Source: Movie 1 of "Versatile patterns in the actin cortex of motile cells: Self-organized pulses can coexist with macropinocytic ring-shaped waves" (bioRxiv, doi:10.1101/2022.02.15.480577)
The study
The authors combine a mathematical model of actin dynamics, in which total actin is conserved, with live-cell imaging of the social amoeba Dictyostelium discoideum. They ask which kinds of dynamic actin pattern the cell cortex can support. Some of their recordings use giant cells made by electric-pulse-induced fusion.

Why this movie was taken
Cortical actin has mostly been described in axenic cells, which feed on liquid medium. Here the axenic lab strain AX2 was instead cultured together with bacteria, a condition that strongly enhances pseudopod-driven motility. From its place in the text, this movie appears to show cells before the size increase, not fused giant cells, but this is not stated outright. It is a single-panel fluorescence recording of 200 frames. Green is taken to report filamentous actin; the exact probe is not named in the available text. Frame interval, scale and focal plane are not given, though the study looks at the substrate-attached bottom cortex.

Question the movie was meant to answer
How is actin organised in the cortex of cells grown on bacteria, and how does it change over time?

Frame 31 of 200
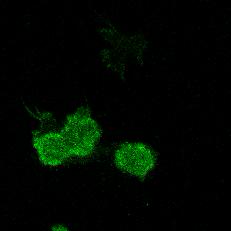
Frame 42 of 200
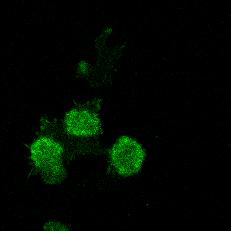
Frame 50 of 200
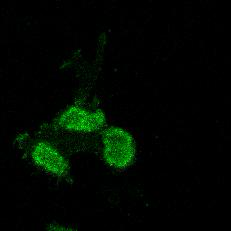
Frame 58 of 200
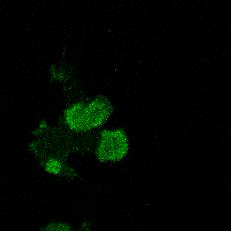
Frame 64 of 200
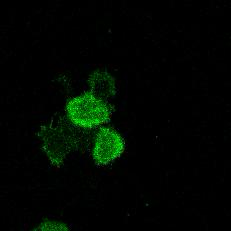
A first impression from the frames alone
Large zones break in two repeatedly, by three different geometries, as if there were a maximum stable zone size. Frames: a large dense zone splits three times, each time after reaching a large area. It splits by waist narrowing (about 29–40), by an internal hole (about 91–99), and by a bay opening from one edge (about 173–187). Smaller zones in the movie shrink or vanish without splitting. Three routes to the same outcome suggest that size, not one local defect, sets the instability. Inference: delayed inhibition or monomer depletion in the oldest cortex could make a patch unstable above a critical width. That would oppose the coarsening expected from simple mass-conserved competition and give a split-and-coarsen cycle. Established work describes splitting of macropinocytic cups in axenic cells, but these are broad, mostly filled ventral zones in bacteria-grown cells.

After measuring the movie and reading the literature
Wide actin patches hollow out, then split
In one amoeba grown on bacteria, two of three breaks of a broad actin patch began with the middle going dim after the patch had grown wide, while the third patch was pinched apart without growing or hollowing.

What the claim needs and lacks: several normal-sized cells, a known scale, and markers for cause. Only one normal-sized cell was filmed in the available movies, so a critical size cannot be established here.

Amoebae grown on bacteria carry broad, bright actin zones on the surface touching the glass. The first reader saw the largest zone break three times and proposed a maximum stable size. The three breaks are real: the zone count rises at about frames 40, 99 and 187 at four thresholds [10], with no duplicated frames [1]. A brightness step at frames 29-33 exaggerates the first waist but not the later separation [1,7].

They are not equivalent. The first zone had stayed near 1,800-2,200 px, kept a bright centre and was narrowing when pinched apart [6,24]; this counts against a size limit. In 2 of 3 breaks the zone had grown, to about 3,000-3,700 px [19], and the centre dimmed first. In the third, dimming at frames 165-170 came before the 'bay' at 173-178 [7,10,24], so hole and bay are probably one process.

Width or age? Across 356 zone-frames, central dimming follows inscribed diameter (r = -0.71), not core age (r = -0.02). None of 214 frames under 36 px was hollow; 7 of 10 at 50-60 px were, but all ten were also old and three were not hollow [29]. This is two events in one cell.

Giant cells give mixed evidence. Three discs in Movie 3, picked by eye, dimmed lastingly from about 86-90 px with differing core ages [20,30,36]; two of them also dipped briefly at 46-53 px. In Movie 2, 0 of 3 zones gave a threshold and two were dim at smaller sizes [22,30]. Estimated scale puts the values at about 10-14 um, near the 10 um wave in Fig. 3b [15,23], but one bar length is assumed.

Best explanation: an expanding macropinocytic wave begins filled and switches off inside once wide; in a small cell the ring then breaks into two zones, and one later wins. The mechanism, and whether width rather than age decides, are untested.

The source already shows this cell splitting in Fig. S5 [23] and says giant-cell waves split and coalesce [17]; it measures no size. Earlier work reports waves that expand, split or fuse, toroids and side ingression [39], wave splitting [37], and cups arising mostly by splitting through several routes [33]. The splitting is ordinary. What remains is a small testable lead about width. I found no such measurement in the passages read; the search was limited.

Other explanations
1. Fixed lifetime, the oldest part switches off whatever the width: about 25%. For: dim points at split 2 were among older pixels (age rank 0.76-0.80, frames 86-88) [19]; all widest frames were old [29]. Against: zones under 42 px with core ages 30-49 frames stayed filled, while split 3 hollowed at core ages about 19-22 [19,29]. Age is of a fixed pixel and zones drift, so it is not excluded.
2. Depletion of a shared actin pool: about 15% as main cause. One zone grows as others are lost, but summed zone area varies about two-fold (about 1,900-3,700 px at the 45% threshold) [10]; total actin was not measured.
3. Cytokinesis or touching cells: under 5%. Dim connecting cortex lies between the daughters [4,5], Fig. S5 outlines one cell [23], and one zone is restored by about 157. No nuclear marker.
4. Focus, or ventral membrane lifting: about 10%. Against: weak cortical signal stays in the gap [4,5]. Brightness steps at frames 26-33 show focus did change then [1].
5. Chance notch or protrusion pulling a zone apart: likely for split 1; does not explain interior dimming in splits 2 and 3.

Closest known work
Nearest: PMC3199247 (opened, keyword passages [39]). In PTEN-null cells waves 'expand, split into two, or fuse' as in wild type; a compact bright area becomes two flanking fronts; a toroid-like state and lateral PTEN ingression are described. Same: fill, expand, hollow, split or fuse, with a central and a side route. Differs: cells recovering from latrunculin; no critical width in the passages read. Left as new: only the suggestion, from two events, that hollowing follows width rather than age, in a bacteria-grown cell.
PMC2851664 (opened, passages [37]): 'Waves can fuse or they may split into two'.
PMC5154761 (opened, passages [33]): 62% of new macropinocytic cups (n = 152) arise by splitting, by several routes; axenic cells, no width threshold in passages read.
PMC7614961 (opened, passages [34]): PIP3 domains expand then stall; reaction-diffusion may limit domain size; concerns cup closure.
PMC7616836 (opened, passages [35]): review; cups split, fuse, fade.
PMC5481797 (abstract in search only [28]): mass-conserving bistable model of circular ruffles. The PNAS 2020 paper cited as reference 12 by the supplement was not found [31] and not read.

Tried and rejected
One maximum stable area for all three splits: rejected, split 1 at about 1,950 px and not growing [6,19]. Three distinct geometries: weakened, interior dimming precedes the bay [7,10]. Pure age trigger: not supported, not excluded [29]. Duplicated frames: none [1]. Constant summed zone area: not seen [10]. Movie 2 zones and two Movie 3 patches: segmentation merged with neighbouring bands or rim, no clean threshold [30]. Cell footprint by low threshold: merges neighbours, so zone size relative to cell size was not measured [29].

